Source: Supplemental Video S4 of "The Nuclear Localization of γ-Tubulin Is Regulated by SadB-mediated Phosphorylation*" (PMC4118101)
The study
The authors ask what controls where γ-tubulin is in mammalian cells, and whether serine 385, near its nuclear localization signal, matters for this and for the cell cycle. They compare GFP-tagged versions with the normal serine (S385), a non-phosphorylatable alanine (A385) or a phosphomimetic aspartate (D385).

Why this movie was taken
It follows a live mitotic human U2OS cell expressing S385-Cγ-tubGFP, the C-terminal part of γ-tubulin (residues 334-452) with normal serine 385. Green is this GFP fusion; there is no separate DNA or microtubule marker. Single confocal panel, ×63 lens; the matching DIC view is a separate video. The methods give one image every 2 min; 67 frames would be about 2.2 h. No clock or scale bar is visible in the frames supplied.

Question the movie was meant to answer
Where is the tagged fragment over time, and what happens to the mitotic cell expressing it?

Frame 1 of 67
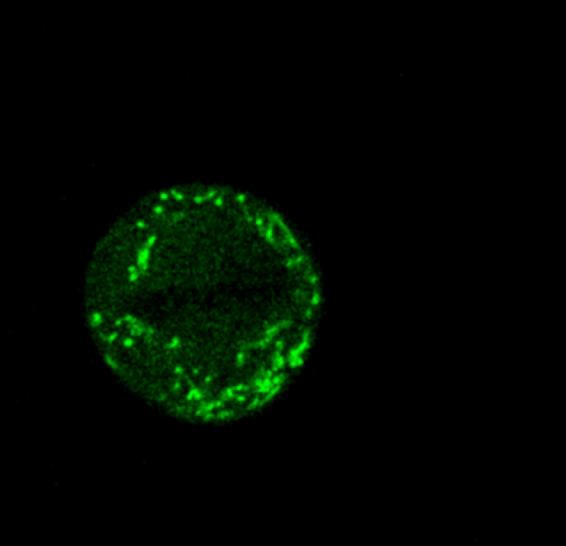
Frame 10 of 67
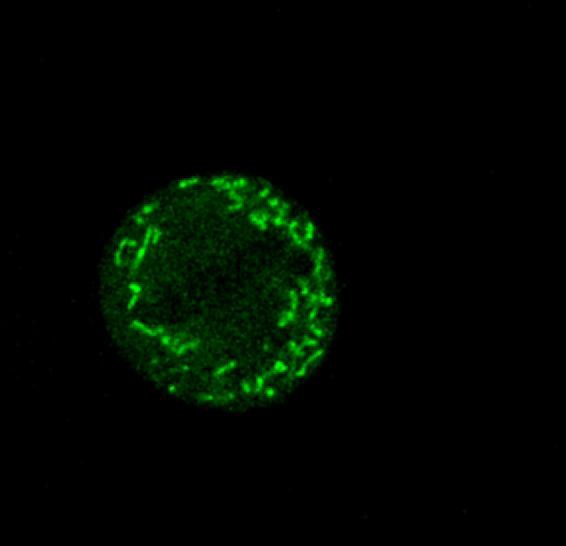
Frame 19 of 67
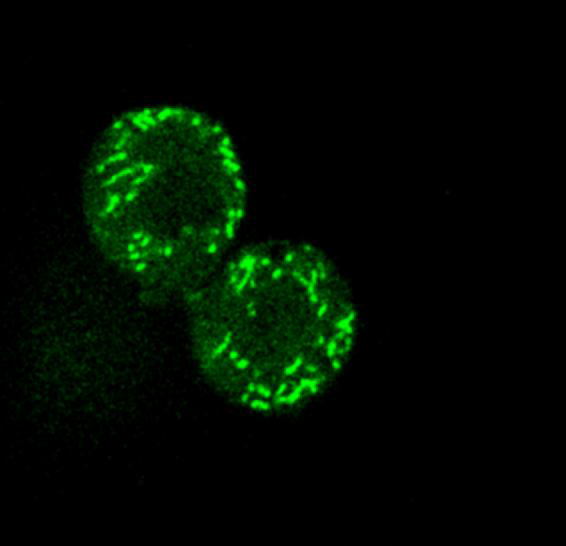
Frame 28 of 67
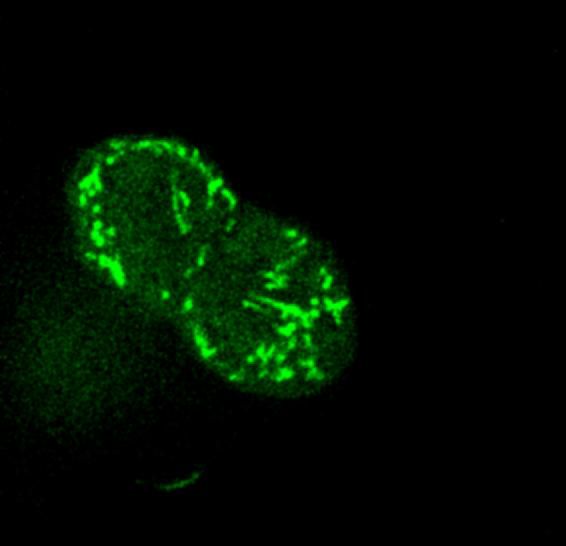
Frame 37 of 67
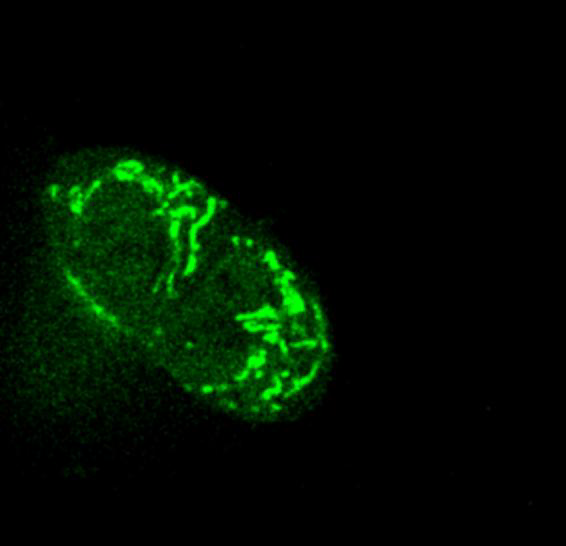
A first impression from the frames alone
The fragment may shift from diffuse to thread-bound as the cell leaves mitosis. Seen: in metaphase the threads are short and thin against an even diffuse pool. By frames 46-61 they are thick, dense and bright, while thread-free cytoplasm near the contact is dark. Inference: if serine 385 is phosphorylated in mitosis and reset at exit, thread binding could rise at exit. This would match the mostly diffuse D385 cell in the earlier comparison, and would make the localization cell-cycle-regulated within one cell. Cell flattening, a sinking focal plane and mitochondrial re-fusion could produce the same look.

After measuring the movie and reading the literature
Threads thicken, but no lasting shift onto them
In the one filmed cell, the green threads fill more of both daughters for a while after division but do not stand out more against the cytoplasm, and the diffuse protein also brightens and collects in the nuclei, so the movie does not show a lasting move onto the threads.

The tests that would settle this, a mitochondrial dye with full volume and an A385 cell followed through exit, cannot be run here. What follows rests on one S385 cell, two daughters and one focal plane.

The reader saw a cell that looks diffuse with small threads in metaphase and thread-dominated an hour later, and proposed that resetting serine 385 moves the fragment onto the threads.

The look is real. Threads become brighter and cover more of the slice, while their width hardly changes. One measurement also favours the reader: thread excess is 0.35-0.39 of all signal at frames 44-48 in 2 of 2 daughters, against 0.26-0.33 in ten metaphase frames. It does not last. By frame 61 it is 0.29 and 0.23, and by frame 65 it is 0.20 in both. A second measure, using local background, shows no rise at frames 37-50 and a later fall, though it may under-read dense threads.

A rise in binding should also make threads stand out more from the cytoplasm. They stand out less: about 4.1 times cytoplasm in metaphase, below the metaphase range in 11 of 12 daughter-frames and never above it. Saturation and neighbour glow lower the late values somewhat. So the transient rise follows thread area in the plane. That is what elongating, gathering mitochondria in a flattening cell would give. The fragment is known to label mitochondria in U2OS, and mitochondria re-elongate from telophase; here both cause and thread identity are inferred.

The diffuse pool is not emptied. Average thread-free cytoplasm is brighter after division than in metaphase. The fragment also appears in nuclei: below cytoplasm over the chromosomes at frame 17, above it in 12 of 12 daughter-frames from 44 to 65, by 1.2 to 1.8 times, in bodies DIC shows as nuclei with nucleoli. My earlier figure of 2.3 came from small spots and was too high. Much of the dark area near the contact is thus contrast with fragment-filled nuclei.

Nothing here tests serine 385. The paper places its phosphorylation rise around S phase and reports no mitotic-exit data. The D385 movie is one different cell, threadless throughout, and cannot speak to timing. Fixed metaphase S385 and A385 cells look alike in Fig. 8B, but ordinary fixation loses such threads.

The paper says only that these cells divided normally. The lasting shift is not supported; a brief rise in one cell, best read as a sampling effect, is all that remains.

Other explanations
A. Thread binding truly rises at exit, with or without serine 385 (about 12%; serine-385 cause specifically about 4%). For: transient rise in share in 2 of 2 daughters; S385/A385 form tubular structures and D385 does not. Against: contrast falls (11 of 12 daughter-frames), the rise is gone by frames 61-65, threads are already 4 times cytoplasm in metaphase, and the paper places the Ser(P)385 rise around S phase. No mitotic-exit phosphorylation data exist in the paper.

B. Focus/flattening alone (about 10%). For: slice signal triples; focus jump at 66-67. Against: nuclear signal exceeds neighbouring cytoplasm in 12 of 12 daughter-frames, though flat cells with thick nuclei could contribute through out-of-plane blur; untested.

C. Rising expression or general brightness (about 6% alone, probable contributor). For: threads and diffuse pool both rise. Cannot be separated from B here.

D. Neighbour glow: contributes at the lower-left edge and to late masks; not measured separately. It would lower late contrast, so part of the late fall (frames 57-66) may be glow. It is weak at frame 44.

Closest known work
Nearest: PMC6123723 (opened): GFP-γ-tubulin 334-449 labels a mitochondria-associated meshwork in live U2OS, and the C-terminal fragment also localises to the nuclear compartment. Same structures; no measurement through mitosis in the passages read. PMC4118101 (source, opened): same movie, no mitotic-exit measurement. PMC8595210 (opened, review): mitochondrial fragmentation and re-elongation in division; no γ-tubulin fragment. PMC5945921 (opened): tubular GFP-fragment structures are not kept by ordinary fixation, so Fig. 8B is weak evidence about threads. PMC8219688 (opened): γ-tubulin nuclear accumulation in S phase. Left as new: only an unexplained transient thread-share rise in 1 cell.

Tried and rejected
First segmentation script gave no output. The automatic mask let in neighbour glow and scored late nuclear texture as thread, so hand masks were used, then split by daughter with cytoplasm kept away from threads, edges and nuclei. The nucleus/cytoplasm ratio of 2.3 from small spots was withdrawn for 1.4-1.8. My first claim of no rise at any stage was narrowed to no lasting rise. D385 circles at frames 48 and 60 overlapped background or neighbour and are not used; at frames 8-36 only 0.2-1.2% of area exceeded 2.5 times the median. Searches showed no report of thread binding changing at mitotic exit; absence from 5 searches is weak.

